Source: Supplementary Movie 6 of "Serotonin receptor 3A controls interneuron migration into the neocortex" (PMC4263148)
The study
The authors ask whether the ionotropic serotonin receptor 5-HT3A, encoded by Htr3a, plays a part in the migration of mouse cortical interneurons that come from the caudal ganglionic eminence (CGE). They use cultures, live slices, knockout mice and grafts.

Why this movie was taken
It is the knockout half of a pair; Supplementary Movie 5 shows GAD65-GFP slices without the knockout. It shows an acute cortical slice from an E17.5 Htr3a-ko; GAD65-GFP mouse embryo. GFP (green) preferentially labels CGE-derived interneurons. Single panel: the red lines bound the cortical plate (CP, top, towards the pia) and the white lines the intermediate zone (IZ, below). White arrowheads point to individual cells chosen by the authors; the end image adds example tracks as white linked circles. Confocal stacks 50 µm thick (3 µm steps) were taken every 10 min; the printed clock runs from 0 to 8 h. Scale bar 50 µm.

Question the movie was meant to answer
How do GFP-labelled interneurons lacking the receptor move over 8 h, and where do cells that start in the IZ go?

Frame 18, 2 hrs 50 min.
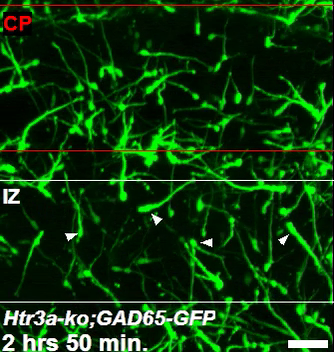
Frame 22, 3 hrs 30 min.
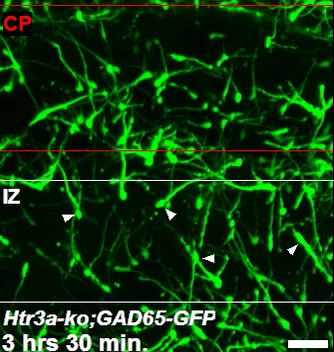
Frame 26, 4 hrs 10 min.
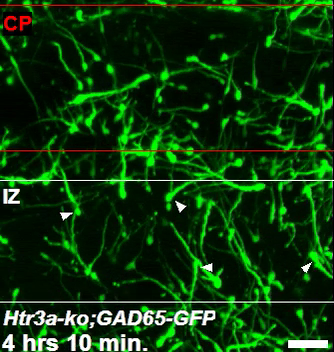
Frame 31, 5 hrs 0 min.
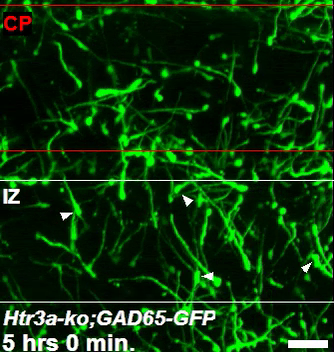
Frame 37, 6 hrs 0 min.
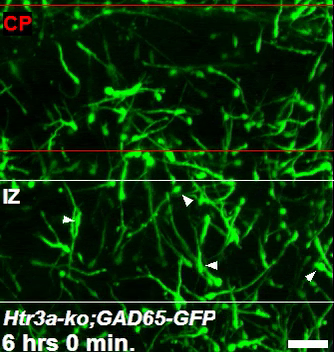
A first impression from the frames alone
The dim cell's reversal follows a probable head-on meeting with an oncoming interneuron. Seen: from about 2:50 the dim cell's arched plateward process is continuous in projection with the leading process of a bright neuron coming the other way along the border. That neuron's soma keeps approaching until about 5:00. The dim cell then loses its process (about 5:20-5:50) and withdraws along an inward one. Established: some migrating neurons, such as Cajal-Retzius cells, disperse by contact repulsion. Inference: the reversal may be contact-triggered repolarisation instead of cell-autonomous loss of direction at the plate border. Part of the 'plateward process' may belong to the other neuron. The 50 µm projection cannot prove contact.

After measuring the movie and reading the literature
Turning back after crossing a neighbour: cause unproven
One young brain cell in a mouse slice did turn back after its front arm overlapped a neighbour's arm, but the overlap was not head-on, it lasted over two hours first and the neighbour carried on, and the cell (and two cells in a control slice) had crossed other cells without turning, so contact is not shown to be the cause.

Tests first: z-planes and a reversal count against a shuffled null, both needed to show contact-triggered turning, cannot be run on this dense 50 µm projection. What follows is one event in one knockout cell.

Migrating interneurons steer with a long leading process. The turn is real: the soma moves at about 65 µm/h until frame 19, slows to 23, nearly stops over frames 30-38, then goes back at 65. The front process fades over frames 33-37 while an inward process joins the soma and extends. Drift and splicing do not explain it.

The meeting is less than described. The bright neuron's process had passed the site by frames 8-12; the marked tip reached its shaft at frames 17-19. Overlap lasted 2 h 20 min before the front was lost, and the somata were 72 µm apart when the cell withdrew. The neighbour kept its process and moved along it over the site. A persistent body at the tip region may be a third cell.

Against contact: this cell made 2 of 2 earlier projected crossings without turning, and 2 of 2 inspected control cells crossed others at the border and entered the cortical plate. The control differs in genotype, and depth is unknown.

For contact, and against my reading: slowing starts at overlap. The border confounds this, and the tracked control cell slows there too, but less (57 to 38 µm/h). A second knockout cell also overlaps, stalls, then goes inward, though its identity is uncertain, and all four marked knockout cells overlap others at or before turning. About half of pixels near the border lie within 5 µm of signal, so overlap is expected either way. Three of four marked knockout cells, this one included, reverse radially, but the authors chose them as cells staying behind.

Loss of an old leading process with selection of a new one at the soma is already described in cortical interneurons, and brief reversals are frequent in control MGE cells in culture. Contact repulsion of interneurons is known from oligodendrocyte precursors.

The paper draws this track and reports reduced entry, lower speed and more pausing in knockouts; the parts read or viewed analyse neither turning nor contact.

My inference is a polarity reversal of known kind at a stalled border position, with overlap not shown to matter. Contact as the trigger stays possible, at about 0.12.

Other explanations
1. Contact-triggered repolarisation (the reader's idea), about 0.12. For: slowing at overlap onset; second cell with a similar order; withdrawal leads away. Against: shaft not tip, long delay, unresponsive neighbour, 2 of 2 earlier crossings by this cell and 2 of 2 control cells without turning. Crossings may lie at different depths, so none of these excludes it.
2. Receptor loss as a contributor to failed entry, about 0.4, compatible with the best reading and with 1. For: the paper finds less entry, lower speed and more pausing in knockout slices (124 against 106 cells, five slices each). Against: control cells also stay in the IZ, and Fig. 4a's control slice shows white tracks that rise and fall back; one cell cannot assign it.
3. Partial identity error, about 0.15: distal process or the rear swelling at about (170,203) belongs to other cells. The soma is traceable through f38-42, so a swap of the whole cell is unlikely.
4. Drift, splicing or bleaching, under 0.03.
Rivals 2 and 3 can coexist with the best reading, so values do not sum to one.

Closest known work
PMC10695954 (nearest; opened, passage read): in migrating cortical interneurons a new process from the soma/swelling can be selected while the former leading process retracts, giving polarity reversals. Same: sequence and broad cell class. Differs: that paper concerns ciliary signalling, with no neighbour contact in the passage read.
PMC11412908 (opened, passages read): control MGE cells in co-culture show frequent brief reversals; active PAK3 gives long ones and erratic movement in deep cortex. Differs: MGE lineage, no contact trigger in the passages read.
PMC10538647 (review, opened): cites Lepiemme et al. 2022, contact repulsion of interneurons by oligodendrocyte precursors. Same: contact redirects interneurons. Differs: glial partner. Original not opened.
PMC3236753 (opened by term search, no match): abstract reports multidirectional interneuron migration in vivo.
Cajal-Retzius contact repulsion: memory only, not found in checks.
PMC4263148: source, opened.
Left as new: only the untested contact trigger between two interneurons.

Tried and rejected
Drift, splicing, brightness change: not sufficient. Soma-soma collision: gap at least 72 µm. Mutual repulsion: neighbour carries on. Early rear process from f24: dropped, the swelling lies on a separate vertical cell. Pixel coverage used as a reversal null: not valid, kept only as a measure of chance proximity. Arguing that reversals are common: arrowhead tracking gives reversal of radial direction in 3 of 4 marked knockout cells (this one included) and a sideways turn in the fourth, but these were picked by the authors as cells staying in the IZ, and the left cell leaves a bright body at about (77,212) to f45, so its reversal may be an identity error. It is therefore weak support.

